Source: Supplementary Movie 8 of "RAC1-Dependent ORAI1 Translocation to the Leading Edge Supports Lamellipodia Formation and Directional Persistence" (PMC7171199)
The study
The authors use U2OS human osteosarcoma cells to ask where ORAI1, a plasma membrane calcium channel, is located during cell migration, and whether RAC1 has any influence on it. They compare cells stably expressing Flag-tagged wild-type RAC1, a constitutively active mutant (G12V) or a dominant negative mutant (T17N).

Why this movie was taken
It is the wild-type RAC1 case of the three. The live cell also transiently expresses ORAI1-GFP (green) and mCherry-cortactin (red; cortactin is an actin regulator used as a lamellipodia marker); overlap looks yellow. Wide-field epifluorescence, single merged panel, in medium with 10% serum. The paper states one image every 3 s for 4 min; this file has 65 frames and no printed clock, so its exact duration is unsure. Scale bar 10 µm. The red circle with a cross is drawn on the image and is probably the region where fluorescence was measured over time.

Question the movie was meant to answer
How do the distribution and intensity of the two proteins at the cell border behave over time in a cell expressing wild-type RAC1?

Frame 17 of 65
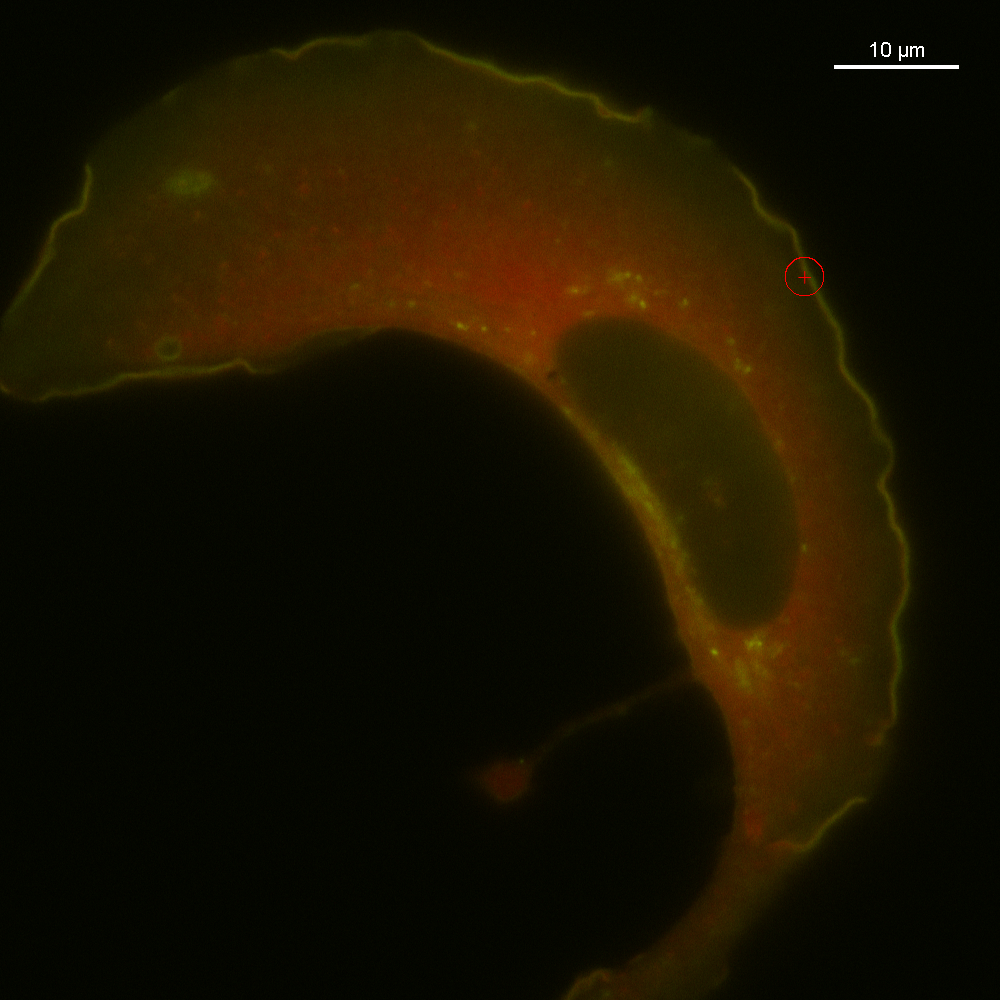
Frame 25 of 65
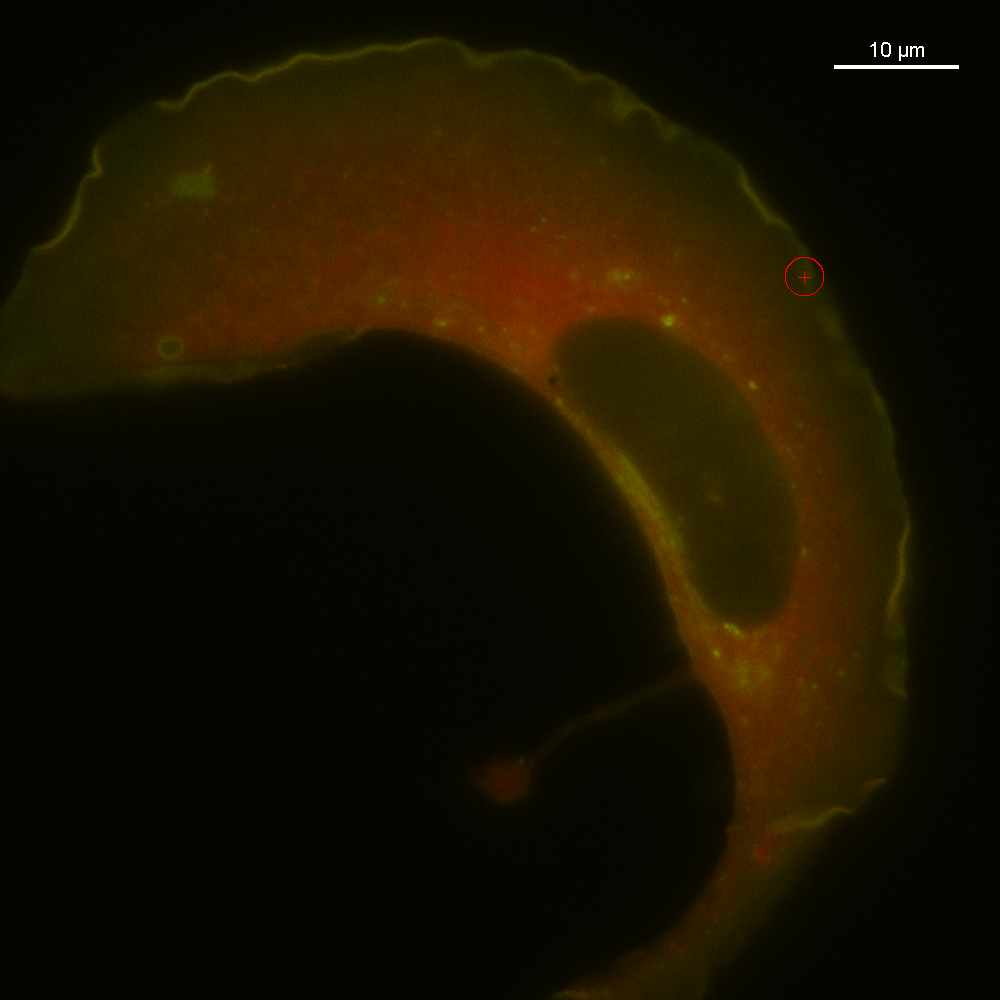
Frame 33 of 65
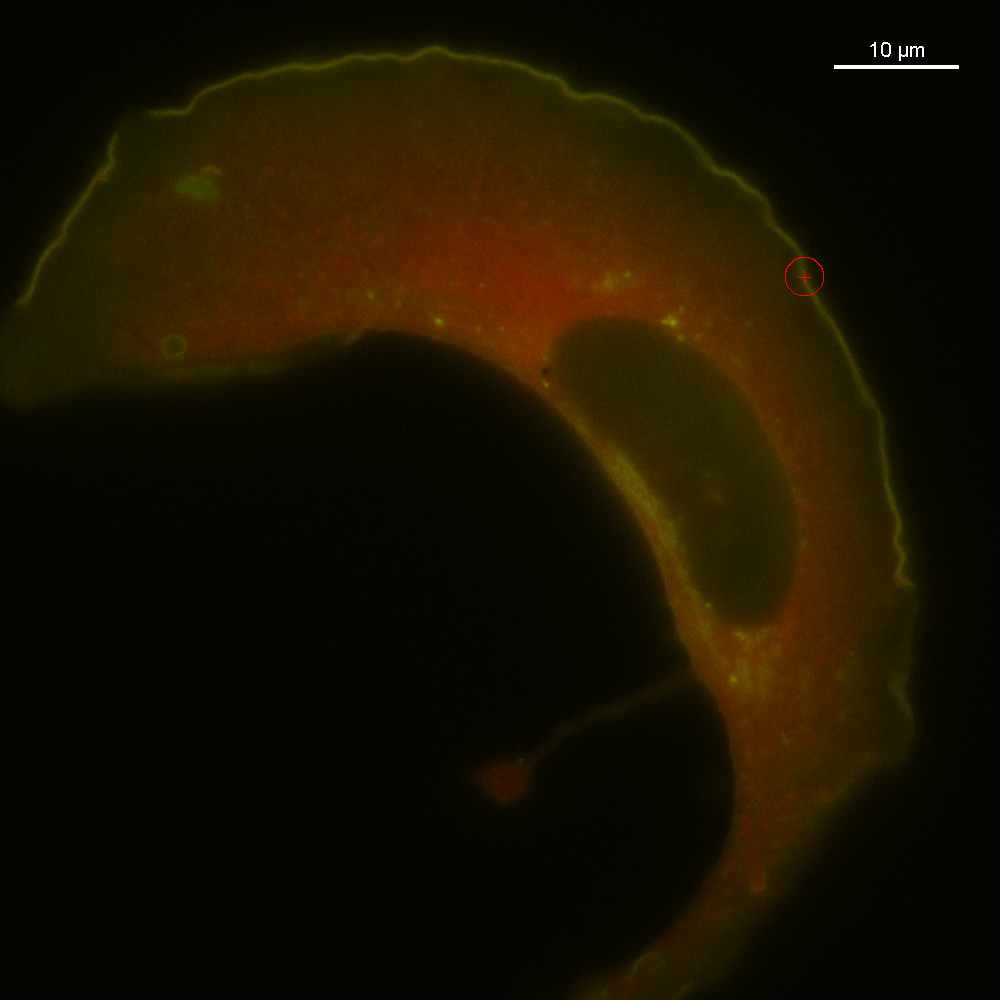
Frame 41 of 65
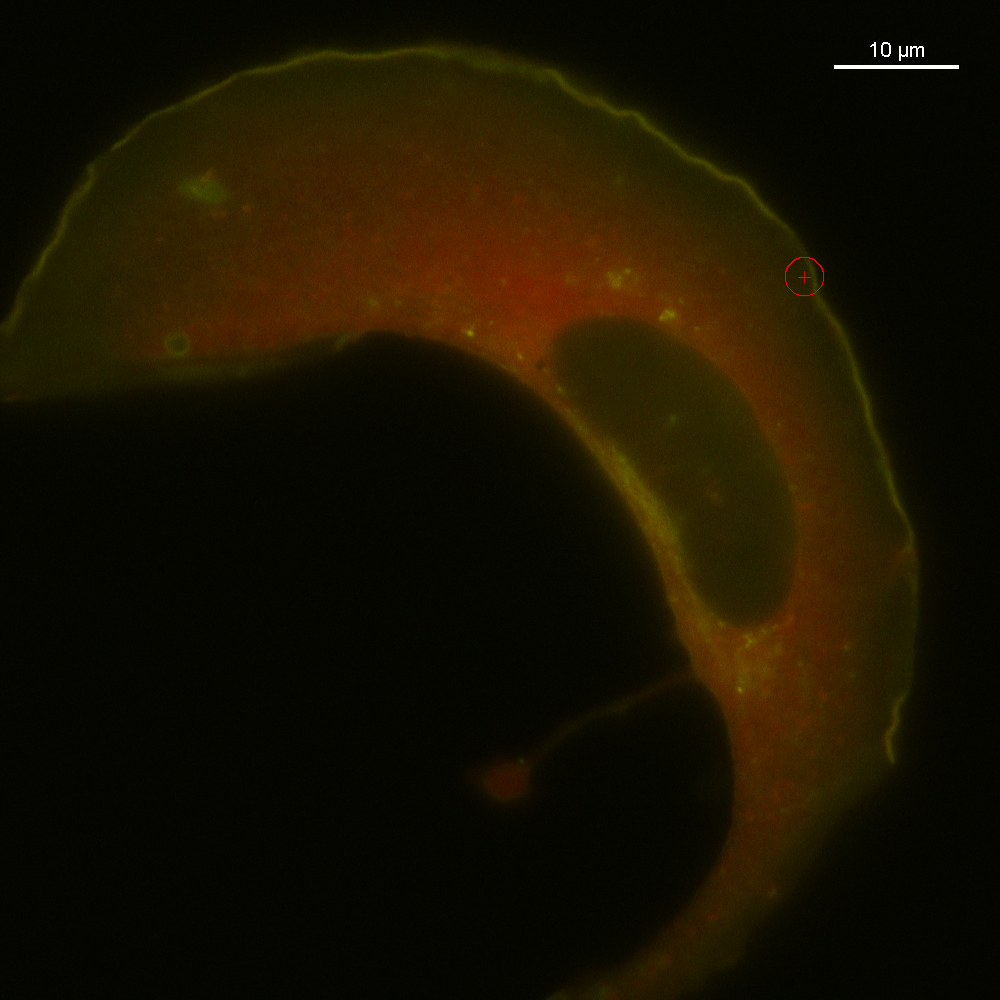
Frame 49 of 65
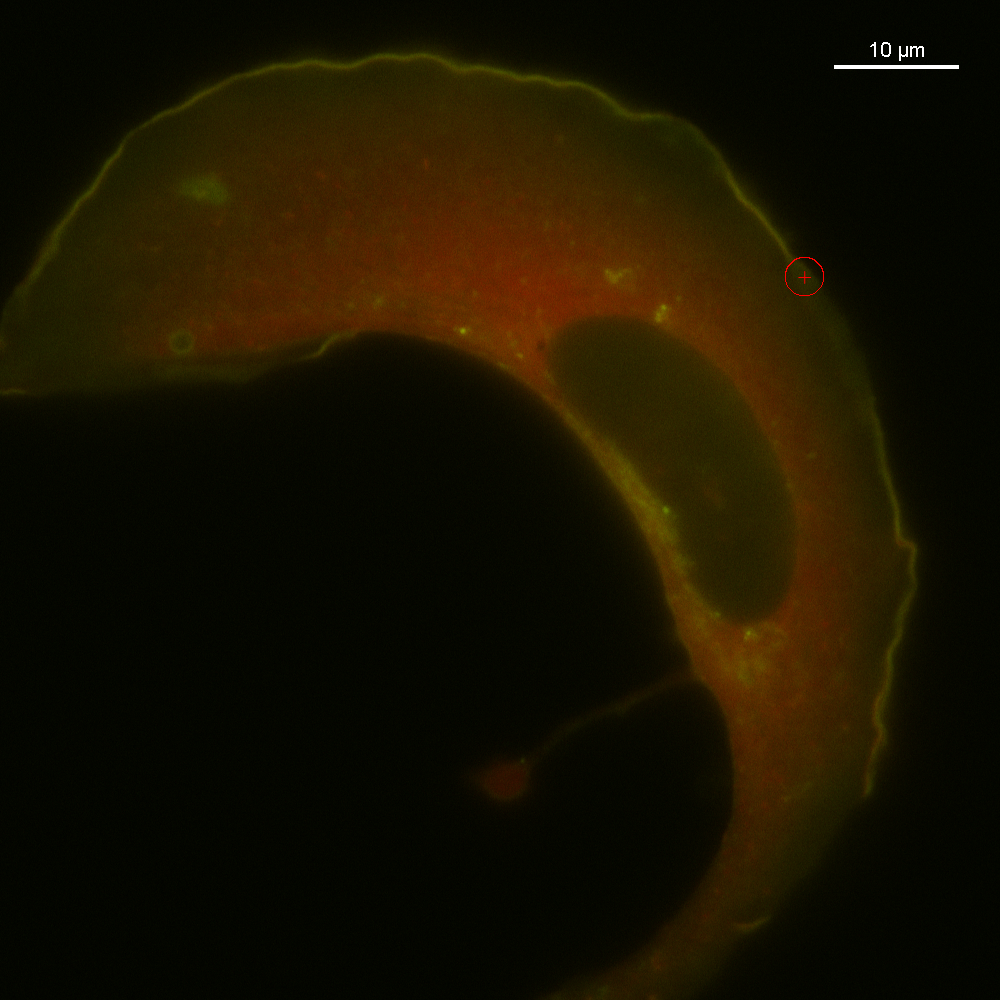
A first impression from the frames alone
The shared ORAI1 and cortactin rim switches on and off roughly every 40 s, like a noisy oscillator. Seen in the frames: the rim is sharp in about frames 17-22, dim in 24-28, sharp in 31-35, weak in 37-39, sharp in 43-46, dim in 48-54 and sharp from about 57. Successive bright centres lie about 11-16 frames apart, or 33-48 s if frames are 3 s apart. Established knowledge: spreading and migrating cells can show periodic edge contraction, in which the lamellipodium detaches, folds back and re-extends over tens of seconds. Inference: ORAI1 may be carried by such a mechanical cycle rather than recruited by a separate signal. Fewer than four full cycles are visible, so true periodicity is unproven.

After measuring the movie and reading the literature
Bright cell rim fades as edge springs out
In this one cell the glowing rim comes and goes without a 40-second clock: it fades when the edge springs outward and brightens as the edge draws back, as a folding and unfolding sheet would, although true gain and loss of protein is not ruled out.

What is not settled comes first. This movie cannot say whether the rim's brightness reflects a folded sheet or protein arriving and leaving. There is no inert marker, no depth information and no myosin inhibition, and my test of the local total does not decide it.

The first reader saw the shared ORAI1/cortactin rim beside the nucleus switch on and off about every 40 s. The switching is real in windows that follow the edge, in both colours, while other rim sectors stay bright. The clock is not supported. Recoveries are 51, 21 and 48 s apart; the main autocorrelation peak is at 75 s and no better than chance over the whole movie (p=0.14). None of 35 bins along the margin has a significant peak at 33-54 s; six do at 60-87 s, so a slower rhythm remains possible.

The clear pattern is mechanical. With an edge definition biased against the result, the edge moved outward in 18 of 18 dimming events and inward in 17 of 17 brightening events (16 of 17 at a second threshold). A RAC1 G12V cell gave 20 of 21 and 24 of 25. The T17N cell has no switching rim. Kymographs show a slow inward drift and a fast outward spring, and in three of three losses viewed the line fans out into a dim band.

I infer irregular ruffling: the sheet gathers or tilts while retracting, then unrolls (about 60%). Supporting this, the local total changes by less than half the rim excess in 12 of 18 dimming and 13 of 17 brightening wild-type events. Against it, 5 and 3 wild-type events, and 14 of 25 G12V brightening events, show the total following the rim, and newly extended sheet could mask a true loss. Recruitment stays at about 30%. The reader's idea that a mechanical cycle carries ORAI1 is therefore partly supported; contraction as the motor is untested.

The paper plots this very circle in Fig. 4 and calls it 'spiking' of both tags; Fig. S7 gives cortical amounts in fixed cells only. The same group reported identical spiking and a preserved ratio in 2017, and Rap2 brightens on retracting ruffles in another cell line. What is left as new is small: the sign of the edge coupling for ORAI1 and cortactin, counted in two cells, and a caution that fixed-circle spikes mix edge motion with amount.

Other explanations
1. Real recruitment on retraction and loss on protrusion: about 30%. For: G12V ON events where total rises with the rim (14 of 25); Rap2 precedent read that way; ORAI1-cortactin co-precipitation in the paper. Against: most WT totals move little; visible fanning-out. Test: ratio to an inert marker; not possible here.
2. Regular ~40 s oscillator: about 5%. For: 3-4 cycles. Against: 21-51 s gaps; 0 of 35 bins with a significant 33-54 s peak. A 60-87 s rhythm (6 of 35 bins) remains weakly possible.
3. Myosin-driven periodic edge contraction with detachment: may power the inward phase; untested, since myosin and adhesions are not imaged. Compatible with the best reading or rival 1.
4. Focus, bleaching, fixed circle: <5% as the main cause. Other rim sectors stay bright meanwhile, red mean falls only 8%, windows followed the edge. Local defocus from tilting is part of the folding reading.
5. Bleed-through: could inflate the 0.95 two-colour correlation; not testable without single-label controls.
6. Edge-detection artefact: tested; it inflated step size and r, but the direction survives.

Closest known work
Nearest: PMC5428229 (opened; same group, 2017): ORAI1-GFP/mCherry-cortactin in U2OS, identical spiking of both tags in ruffles, ratio preserved through protrusion and retraction, kymographs of cortactin. Read as a functional/physical link. Left as new: the sign and event counts linking rim brightness to edge direction (dim on outward, bright on inward).
PMC12752515 (opened): GFP-Rap2a absent from extending ruffles, accumulates as they retract (60 ruffles, 10 cells); same phase relation, different protein and cell line, read as recruitment. This makes the phase relation itself a known kind.
PMC7171199 (source, opened): spiking plotted, no edge analysis found.
PMC11507850 (opened, a check, review): poorly adhering lamellipodia lift backward as ruffles.
PMC4421034 (opened, a check, review): local calcium pulses synchronise with lamellipodial retraction.
PMC2797395 (opened): cites Giannone 2004 on periodic contractions; the original was not found or read.
PMC8942371, PMC10724141, PMC5730206: abstracts only; Rac/Rho cycles, IQGAP1 in retracting areas.

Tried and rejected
- 40 s clock: rejected; post hoc frame-17 peak at 72 s reported but not relied on.
- Near-constant local total as proof of folding: rejected on re-check, because added flat sheet could cancel a true loss and a minority of WT events, and 14 of 25 G12V ON events, go the other way.
- Every bin moves in the expected direction: with threshold edges 65-67 of 68 and 82-85 of 86 WT bins; bins are neighbours, so merged events are now counted.
- 7.9 px step: inflated by the edge definition; 3-5 px used.
- Red leading green: explained by channels captured about 0.25 frame apart.
- Duplicate frames, whole-frame focus or intensity jumps: not found.
- Checks failed and were rerun (15, 25).

